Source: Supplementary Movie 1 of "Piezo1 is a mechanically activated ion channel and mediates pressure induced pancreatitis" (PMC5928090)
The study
The authors ask whether the ion channel Piezo1 has a role in mouse pancreatic acinar cells and in the pancreas's response to pressure. They use Yoda1, a small-molecule Piezo1 agonist, the channel blocker GsMTx4, and mice with Piezo1 deleted in acinar cells.

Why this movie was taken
It is the wild-type acini + Yoda1 recording (label "WT acini + Yoda1"); companion movies use the blocker or knockout acini. Acini isolated from mouse pancreas were stuck to glass and loaded with the calcium indicator Calcium 6-QF (green, brighter when intracellular calcium is higher). Single panel, widefield fluorescence, ×20 objective, room temperature, 2 mM calcium in the medium. Per the methods, Yoda1 (25 µM) is added 30 s after the start; an on-screen label names it. Images were recorded every 400 ms over 3 min; the file has 216 frames and the printed clock runs 00:00 to 03:00 (read as min:s). The green bar's length is not printed (the related figure gives 10 µm). The exact wild-type strain is not stated for the movie.

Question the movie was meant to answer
Does the indicator signal in wild-type acini change or stay the same after Yoda1 is added, and if it changes, when and where?

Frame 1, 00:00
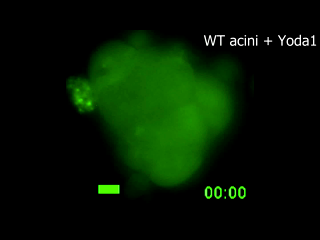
These pancreatic acinar cells are at rest, holding cytosolic calcium low before any agonist arrives: Calcium 6-QF gives a dim, fairly even signal across the lobed cluster, and no cell stands out as strongly active. An acinus is a ball of polarized epithelial cells that store digestive proenzymes in granules at the apical pole, facing a shared lumen. Normally, acetylcholine or cholecystokinin triggers IP3-driven calcium release from the ER, often as brief apical spikes that drive exocytosis, and SERCA and plasma-membrane pumps then restore the low level. Large, sustained rises are known from other work to activate trypsinogen inside the cell and injure it.

Piezo1 would offer another route: a stretch-gated cation channel that lets calcium in from the 2 mM outside. Yoda1 favours its open state, so adding it tests for functional channels without applying pressure.

The slightly brighter lobes probably reflect thicker cell layers or uneven dye loading as much as calcium, since widefield light sums through the cluster and a single-wavelength dye gives no absolute concentration. The small, speckled body attached to the acinus is probably a damaged cell or fragment with dye trapped in organelles, so I would not read its brightness as signalling. One frame cannot exclude spontaneous oscillations.

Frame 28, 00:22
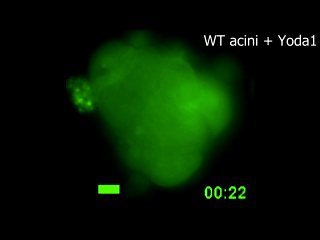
A few neighbouring cells at one side of the acinus raise their cytosolic calcium before Yoda1 is due at 30 s, so this rise is probably spontaneous, unless the agonist arrived early. The cluster stays steady until about 00:15, when Calcium 6-QF brightens at the tip of one cell, where it meets its neighbours. Within about 3 s the rise extends through the adjoining lobe, and by 00:22 it reaches farther into the cluster, while cells on the far side remain near baseline.

That starting point may be an apical pole, though the lumen is not resolved. In acinar cells generally, IP3 receptors concentrate apically and start calcium waves there, and gap junctions help neighbours respond together. Residual stimulation from isolation could be the trigger, and Piezo1 opened by mechanical disturbance is also possible. Blurred light from the active cells may exaggerate the spread. Any Yoda1 response must now be judged against this active baseline.

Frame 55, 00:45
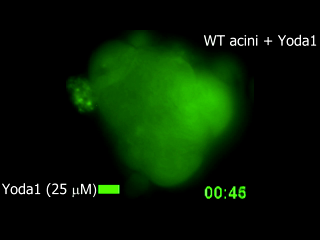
Yoda1 is now in the bath, and within about 15 s the lobe that was already active raises its calcium above its earlier peak, while most of the acinus stays near baseline. The activity first passes between neighbours: from about 00:29, only seconds after the label appears, an adjoining cell, deeper in the cluster, brightens up to a sharp edge, probably its border, and the outer lobe then dims slightly. Between about 00:38 and 00:42 Calcium 6-QF brightens strongly across the outer lobe, and it is still high at 00:45. A dim, out-of-focus lobe beside it, unchanged during the pre-drug rise, brightens slightly in the same seconds. It may be the first quiet cell to join, though blur from the outer lobe's rim could contribute.

Yoda1 must mix and enter the membrane before it favours Piezo1 opening, so a delay of seconds fits calcium entry, perhaps amplified by ER release. But the main responders were active before the drug, so a second spontaneous wave, passed on through gap junctions or a released messenger, fits as well. A drug effect would be more convincing if clearly quiet cells joined in or the rise persisted. The speckled body only fades steadily, as bleaching of trapped dye would.

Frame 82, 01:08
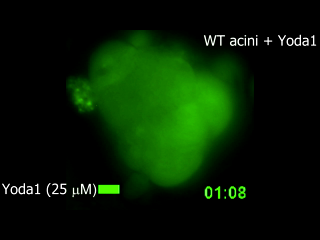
The active cells now partly clear their calcium, and the deeper one then starts to climb again, so the response is staggered between neighbours on this side of the acinus and has not become general. Both the outer lobe and the adjoining deeper cell lose Calcium 6-QF signal until about 00:57; the outer lobe then levels off without a clear return to its resting level, while the deeper cell slowly recovers and stands out against a sharp edge. By 01:08 the base of the next lobe also looks slightly brighter. A small step at about 01:05 lifts every part of the cluster equally, even the speckled body, so it is probably a change in illumination or recording and not calcium. The far side otherwise remains near baseline.

The fall probably reflects SERCA and plasma-membrane pumps outpacing release and entry; the level that remains would fit continuing influx through Yoda1-opened Piezo1. The staggering between cells suggests spread through gap junctions or separately timed ER release, since a bath-applied agonist should reach exposed cells at similar times. Unequal Piezo1 levels or drug access could also stagger them. Continuation of the pre-drug activity is still not excluded.

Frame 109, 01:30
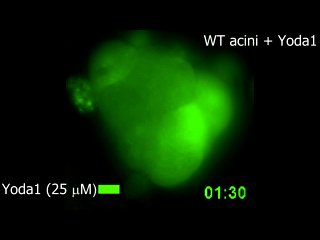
The deeper cell now fires the largest calcium rise so far, and the far lobe of the acinus begins to join in. From about 01:12 this cell's Calcium 6-QF signal climbs steeply and peaks near 01:23, still bounded by the sharp border with its quiet neighbours. The lobe below brightens more modestly alongside it, and the outer lobe rises again, mostly between about 01:19 and 01:25. By 01:30 the deeper cell has eased only slightly, though near-saturated brightness may hide part of its time course.

A jump within seconds, more than 40 s after Yoda1, suggests that slow Piezo1 influx may have primed ER release through IP3 or ryanodine receptors, with continued entry holding calcium up. A spontaneous wave could look similar.

Quiet cells also stir: a small cell beside the far lobe brightens faintly for a few seconds near 01:12, and another, nearer the lower lobe, from about 01:19. At about 01:29 the far lobe itself starts to brighten, first along its inner edge facing the cluster. This favours a drug effect over purely local activity, but the changes are small and need to persist.

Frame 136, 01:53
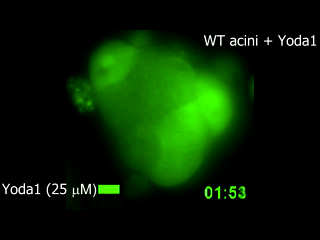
The far lobe now commits to a clear calcium rise of its own, so the response includes a large cell or cell group that was quiet before Yoda1. Its Calcium 6-QF signal starts at the inner edge and fills the lobe outward over about 10 s, stops sharply at its border, peaks between about 01:44 and 01:48, then eases but stays well above its earlier level at 01:53. That direction resembles the apical-to-basal wave of ER release seen with carbachol in other acini (PMC3504040), if the inner edge is apical, which I cannot confirm here. Dim cells lie between this lobe and the active side, so a simple wave crossing the acinus is less likely; Piezo1 entry that started release later in this lobe fits better. Coupling out of focus or a late spontaneous rise remains possible.

On the active side, the deeper cell falls from its peak, the lobe below adds a brief spike near 01:34, and the outer lobe climbs to near saturation. The outer lobe's calcium therefore stays high instead of returning to rest between spikes, as expected if continuing influx opposes the pumps, probably with ER release on top. The central cells show at most a slight, brief rise near 01:34, perhaps because they have less Piezo1 or less exposed membrane.

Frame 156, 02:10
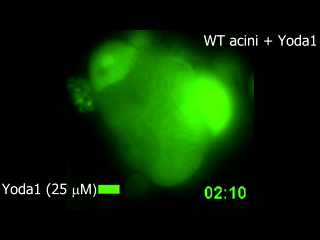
The outer lobe now drives its calcium to the highest level so far, while quiet cells elsewhere join one after another. The outer lobe's Calcium 6-QF signal climbs steeply from about 01:54 to 02:02, filling the cell up to a straight border with the deeper cell, and stays saturated to 02:10, so any further rise is hidden. Sustained Piezo1 entry, probably with ER release or store-operated entry, could outpace the pumps here; failing calcium control in a damaged cell would look similar. The deeper cell has stopped falling and holds a lower level, and the lobe below gives only a brief spike near 01:55.

A central cell beside the far lobe spikes for a few seconds near 01:57, and another, between the lower and far lobes, jumps within about 2 s at 02:05 and stays up; a slight step across the whole cluster at that moment is far smaller. From then a small lobe next to the far lobe also climbs, by nearly half by 02:10. This late recruitment weakens my suggestion that the central cells have little Piezo1; slower drug access or coupling fits too. The far lobe dips until about 01:55 and then rises again, which looks more like repeated release than a steady plateau.

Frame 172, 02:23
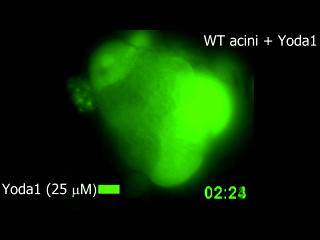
The deeper cell and the lower lobe raise their calcium again, almost together, after partly clearing it, so these cells are cycling instead of holding one plateau. From about 02:13 to 02:16 Calcium 6-QF begins to climb in both; by 02:23 the deeper cell is near saturation and its border with the still-saturated outer lobe is lost. The lower lobe fills up to a sharp edge with its central neighbours, so its gain is more than glare.

A repeat about a minute after the deeper cell's earlier peak suggests that SERCA refilled the ER and release fired again, with Piezo1 entry probably supplying the calcium. The near-synchrony fits gap-junction coupling, though pre-drug-type oscillation could also recur.

Meanwhile, the far lobe passes a second, higher peak at about 02:13, some 25 s after its first, and then falls while remaining raised. The small lobe next to it keeps climbing and has nearly doubled its signal since about 02:04, a strong late response from a previously quiet cell or group. The central cell recruited near 02:05 wavers but stays raised. The acinus is therefore responding cell by cell, without a uniform sustained rise.

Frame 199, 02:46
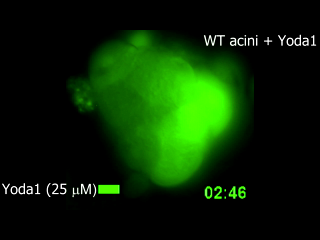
The far lobe now clears most of its calcium, ending a rise that lasted about a minute, with two peaks, even though Yoda1 had not been reported washed out. Its Calcium 6-QF signal falls steadily from 02:23 to about 02:38, until its border with the central cells is faint, then changes little. Pumps can therefore restore calcium here, perhaps as ER release ends or Piezo1 inactivates, though Yoda1 is known to slow inactivation (PMC4456433). The central cell recruited near 02:05 recovers too, by about 02:32, and the small lobe next to the far lobe eases slowly from its peak.

The lower lobe also dims after about 02:31, with a short rebound near 02:40, so its second rise is transient too. The outer lobe and the adjoining deeper region stay near saturation, with the outer lobe's margins easing by 02:46; sustained influx or failing clearance would both fit. Beside the outer lobe, a central cell stands out up to a sharp edge from about 02:31 to 02:43, then less so. It probably rose modestly, although dimming neighbours and nearby glare add to the contrast.

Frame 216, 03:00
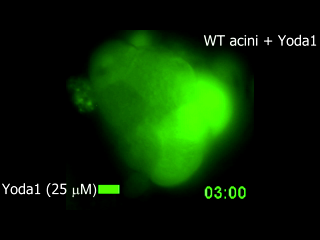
The acinus ends the recording with calcium still divided sharply between neighbours: the outer lobe and adjoining deeper region stay near saturation, while the lower lobe remains at a moderate level. For the two brightest areas that makes about 35 s or more without recovery toward rest, and the outer lobe's rim, which had eased, brightens again from about 02:55, so entry and release match or exceed pumping there. Piezo1 held open by Yoda1 could do this, as could store-operated entry or failing clearance, and saturation hides most of any oscillation.

Elsewhere, the far lobe stays near the level it had before it responded, and the small lobe next to it keeps clearing. Central cells are still active one at a time: one near the far lobe gives a brief Calcium 6-QF spike at about 02:54, and another, beside the lower lobe, steps up by 02:56 and mostly holds. They outline a dimmer central cell that stays flat.

Over the movie, calcium activity grew and recruited initially quiet cells after Yoda1, unevenly and over tens of seconds. That fits a Piezo1 contribution, but activity began before the drug, so attribution needs the GsMTx4 and knockout recordings.

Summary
Pancreatic acinar cells keep cytosolic calcium low with ER and plasma-membrane pumps, and known secretagogues raise it mainly by IP3-driven ER release. Piezo1 offers an entry route that Yoda1 should open without pressure. Calcium 6-QF was low and fairly even at 00:00, but a few neighbouring cells became active from about 00:15, before Yoda1 was due at 00:30. After addition, the already active outer lobe rose by 00:42, the adjoining deeper cell peaked near 01:23, and the previously quiet far lobe rose from about 01:29, peaking near 01:48 and again near 02:13. The outer lobe saturated around 02:02. The deeper cell and lower lobe partly cleared their calcium, then rose again by 02:23; a small lobe beside the far lobe nearly doubled between 02:04 and 02:23, while central cells joined briefly at different times. The far lobe recovered mostly by 02:38, whereas the outer lobe and adjoining region stayed near saturation to 03:00. The acinus thus responded cell by cell, probably through entry combined with ER release, though the movie cannot separate these sources.

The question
The indicator signal changes after Yoda1: it rises strongly but unevenly. The active side is higher by 00:42 and far brighter at 02:23 and 03:00 than at 00:00; the far lobe is clearly raised at 01:53 and largely recovered by 03:00. One central cell changes little. Two small steps, near 01:05 and 02:05, lift the whole cluster including the speckled body and are probably illumination or recording changes; otherwise that body only fades, so the large, bordered rises are not a general brightening. The movie clearly answers whether, when and where the signal changes, but only partly whether Yoda1 caused it, because activity began near 00:15. In the companion recordings, one acinus each, the acinus with GsMTx4 rises only slowly, by about a third overall at 03:00, beginning before Yoda1 and without saturating. The knockout acinus mostly fades, apart from late brief rises, the largest in one cell near 02:40. The contrast supports a Piezo1 contribution, but the knockout activity shows that brief rises can occur without acinar Piezo1; vehicle controls and more acini are still needed.

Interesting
First, calcium activity starts before Yoda1 in the cells that later respond most. They may be primed, mechanically disturbed or injured by isolation. The early activity is clear, but its cause is uncertain; longer baselines, vehicle controls and a viability dye would help.

Second, neighbours differ sharply across their borders, and the far lobe recovers while the outer lobe does not. This could reflect unequal Piezo1, drug access, pumping or coupling. I am confident of the difference, not its cause; confocal imaging with a ratiometric dye, gap-junction block and Piezo1 reporter mapping could separate these.

Third, several cells rise repeatedly: the deeper cell peaks near 01:23 and again around 02:27, the second time almost together with the lower lobe, and the far lobe peaks twice about 25 s apart. The far lobe's first rise also begins at its inner edge and spreads outward, as an apical-to-basal wave would (seen with carbachol in other acini, PMC3504040), though its polarity is not visible. Repeated ER release supported by calcium entry could produce this, but two peaks do not establish a rhythm, and glare may add to the synchrony. Longer recordings with calcium-free medium, SERCA inhibition or IP3-receptor block would test it.

